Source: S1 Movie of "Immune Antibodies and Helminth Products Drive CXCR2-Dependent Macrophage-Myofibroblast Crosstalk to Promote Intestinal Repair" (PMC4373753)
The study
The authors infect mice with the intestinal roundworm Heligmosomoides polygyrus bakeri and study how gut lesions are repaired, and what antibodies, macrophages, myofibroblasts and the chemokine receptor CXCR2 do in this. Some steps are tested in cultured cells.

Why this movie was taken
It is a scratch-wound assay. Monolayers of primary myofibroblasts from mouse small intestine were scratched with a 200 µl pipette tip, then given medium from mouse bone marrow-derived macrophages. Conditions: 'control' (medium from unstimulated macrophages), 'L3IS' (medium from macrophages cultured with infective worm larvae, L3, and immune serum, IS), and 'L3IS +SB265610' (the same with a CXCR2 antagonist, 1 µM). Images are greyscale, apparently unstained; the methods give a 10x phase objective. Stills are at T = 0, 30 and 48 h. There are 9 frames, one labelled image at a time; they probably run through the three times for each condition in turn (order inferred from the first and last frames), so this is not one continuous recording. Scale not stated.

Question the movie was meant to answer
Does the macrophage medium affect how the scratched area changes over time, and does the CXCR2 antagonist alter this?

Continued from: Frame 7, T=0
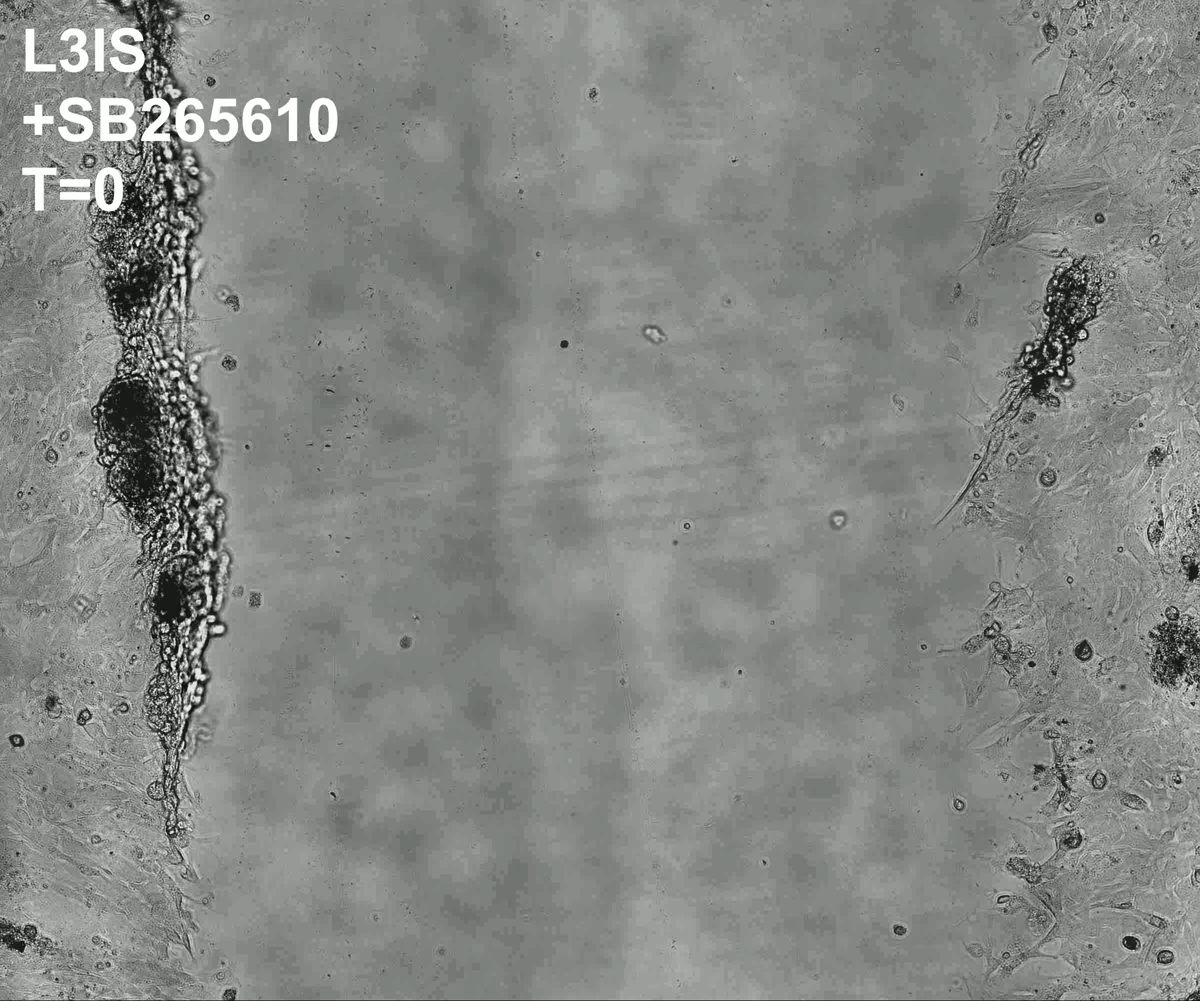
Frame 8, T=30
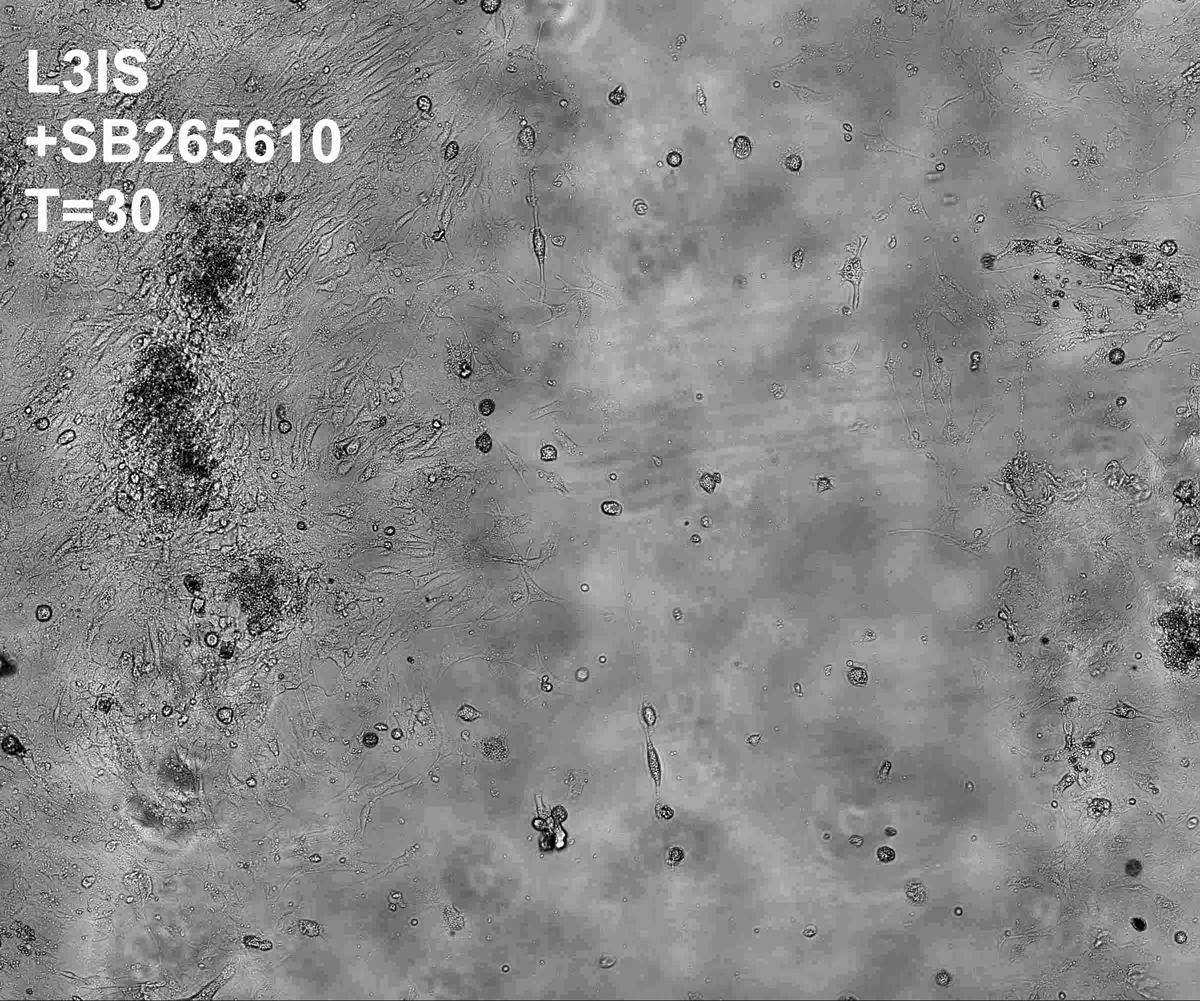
The myofibroblasts still migrate with CXCR2 blocked, but they lag and do so unevenly. About two-thirds of the starting gap remains, more in the lower field, where the L3IS wound of equal starting width kept about two-fifths. The fronts have thus covered roughly half the distance, which fits CXCR2 helping early movement, although one uneven field cannot establish it. From the left, a thin sheet has spread well past the old edge. On the right, the front has hardly left its original line and only sparse, thin cells reach in, while the compact clump there has drawn back from the gap.

The heaped left ridge has flattened into granular clumps with elongated cells fanning outward. This favours the ridge supplying cells over holding them back, probably as rounded cells reattached, spread and crawled away. A dense clump behind the right margin has stayed put, so this is probably the same stretch of wound and the asymmetry is real.

Isolated bipolar cells now lie in the formerly bare gap, either as scouts or as detached cells that resettled. One lies right on the faint line seen in the bare surface at T=0, so the score probably guides it; in other work fibroblasts elongate along grooves (PMC10709656). Round bodies there are also more numerous, probably shed or dying cells, perhaps from the ridge; drug toxicity cannot be judged.

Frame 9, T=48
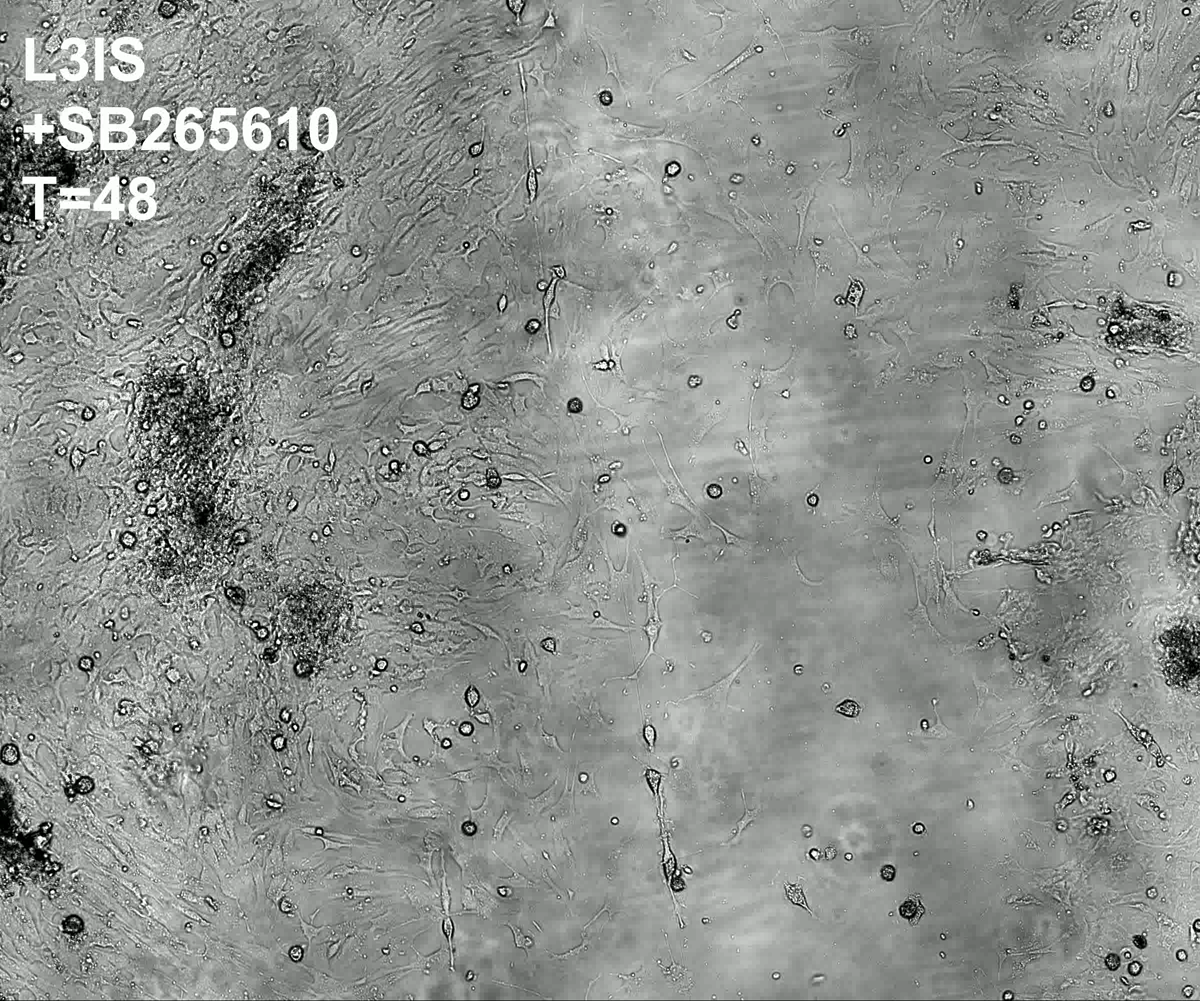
The myofibroblasts keep moving with CXCR2 blocked but do not close the wound by 48 h. A third to a half of the starting gap is still sparse, widest in the lower field, where the equally wide L3IS wound was nearly closed. Since 30 h, however, the fronts have gained about as much ground as the L3IS fronts did over the same interval, so the shortfall arose mainly before 30 h. The left sheet has thickened and supplied most of the advance, while the right still sends out only sparse, thin cells, and scattered cells span the upper gap. This fits CXCR2 signalling helping the cells begin or speed up repair, perhaps through chemokines in the macrophage medium, rather than being needed for movement itself. The ragged right margin, poor in cells from the start, could explain much of the lag instead.

Bipolar cells lie in a row along the scored line first seen in the bare gap, so contact with the surface probably steers these isolated cells along the wound instead of across it.

The persisting clumps mark the same stretch of wound. Upper clumps on both sides look narrower and more compact, perhaps because the cells pulled together or loose ones left. Spread cells argue against wholesale killing, but milder toxicity or an effect on division remains possible. The uneven starting margins, single fields and absence of drug with control medium keep the CXCR2 conclusion provisional.

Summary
Intestinal myofibroblasts are contractile, matrix-secreting cells that help repair gut lesions. When the sheet is cut, its edge bunches into cords or clumps, probably through recoil. Thin processes are already present at T=0 in every condition. By 30 h the bunched edges had mostly spread and cells had moved into the gap, some individually. In control medium about half the gap or a little less remained at 30 h, and a continuous sparse strip of a quarter to a third persisted at 48 h. With medium from macrophages given larvae and immune serum, about two-fifths remained at 30 h and only patches, about a tenth, at 48 h. This wound started about a fifth narrower, so total distance covered was similar. With CXCR2 blocked, in a wound as wide as the L3IS one, about two-thirds remained at 30 h and a third to a half at 48 h; the right front hardly moved at first. The gap filled with loose, elongated cells ahead of denser streams, which fits mesenchymal crawling followed by infilling. Migration seems intrinsic to the cells. CXCR2 signalling may help it most in the first 30 h. Cell division may also contribute.

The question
The movie answers it partly. L3IS medium goes with more complete closure at 48 h, but the control wound was wider and its fronts travelled about as far, so faster movement is not shown here. The antagonist comparison is stronger, because starting widths match: closure was about half that of L3IS by 30 h, then proceeded at a similar pace. Spread cells in the gap show that movement persists. This fits CXCR2 signalling by macrophage chemokines; larvae plus immune serum raise CXCL2 and CXCL3 transcripts in such macrophages (PMC3828184). In the paper's companion movie, with human cells, the gap also fills by 30 h with stimulated medium and stays partly open with antagonist, although starting densities differ. It is not proof, because each condition is one field with three stills, the control stills may not show the same stretch, margins differed, and antagonist with control medium was not shown. Migration, division and mild toxicity cannot be separated.

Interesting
1. Isolated bipolar cells often lie along the wound axis (control 48 h, L3IS 30 h, antagonist 30 and 48 h), while many cells in the streams behind point across it. With antagonist, several lie on a faint line already visible in the bare surface at T=0, so the pipette tip probably scored a groove that guides them, as grooves do for other fibroblasts (PMC10709656). Fairly sure for that wound, unsure for the others. Test: compare scratches with removable barriers on smooth or grooved substrates.

2. Dense clumps persist while cells fan out from them (control 48 h; antagonist 30 and 48 h). They may be contractile aggregates that release migrating cells. Persistence is fairly certain with antagonist; release is a guess. Test: track labelled clump cells, with and without a myosin inhibitor.

3. With antagonist the lag arises before 30 h and closure then keeps pace with L3IS. CXCR2 may help cells start moving, the drug may lose effect, or the ragged right margin may simply have had few cells to send. Tentative, given single fields. Test: continuous imaging with EdU labelling, mitomycin C, and antagonist added early or at 30 h, on wounds of equal width.

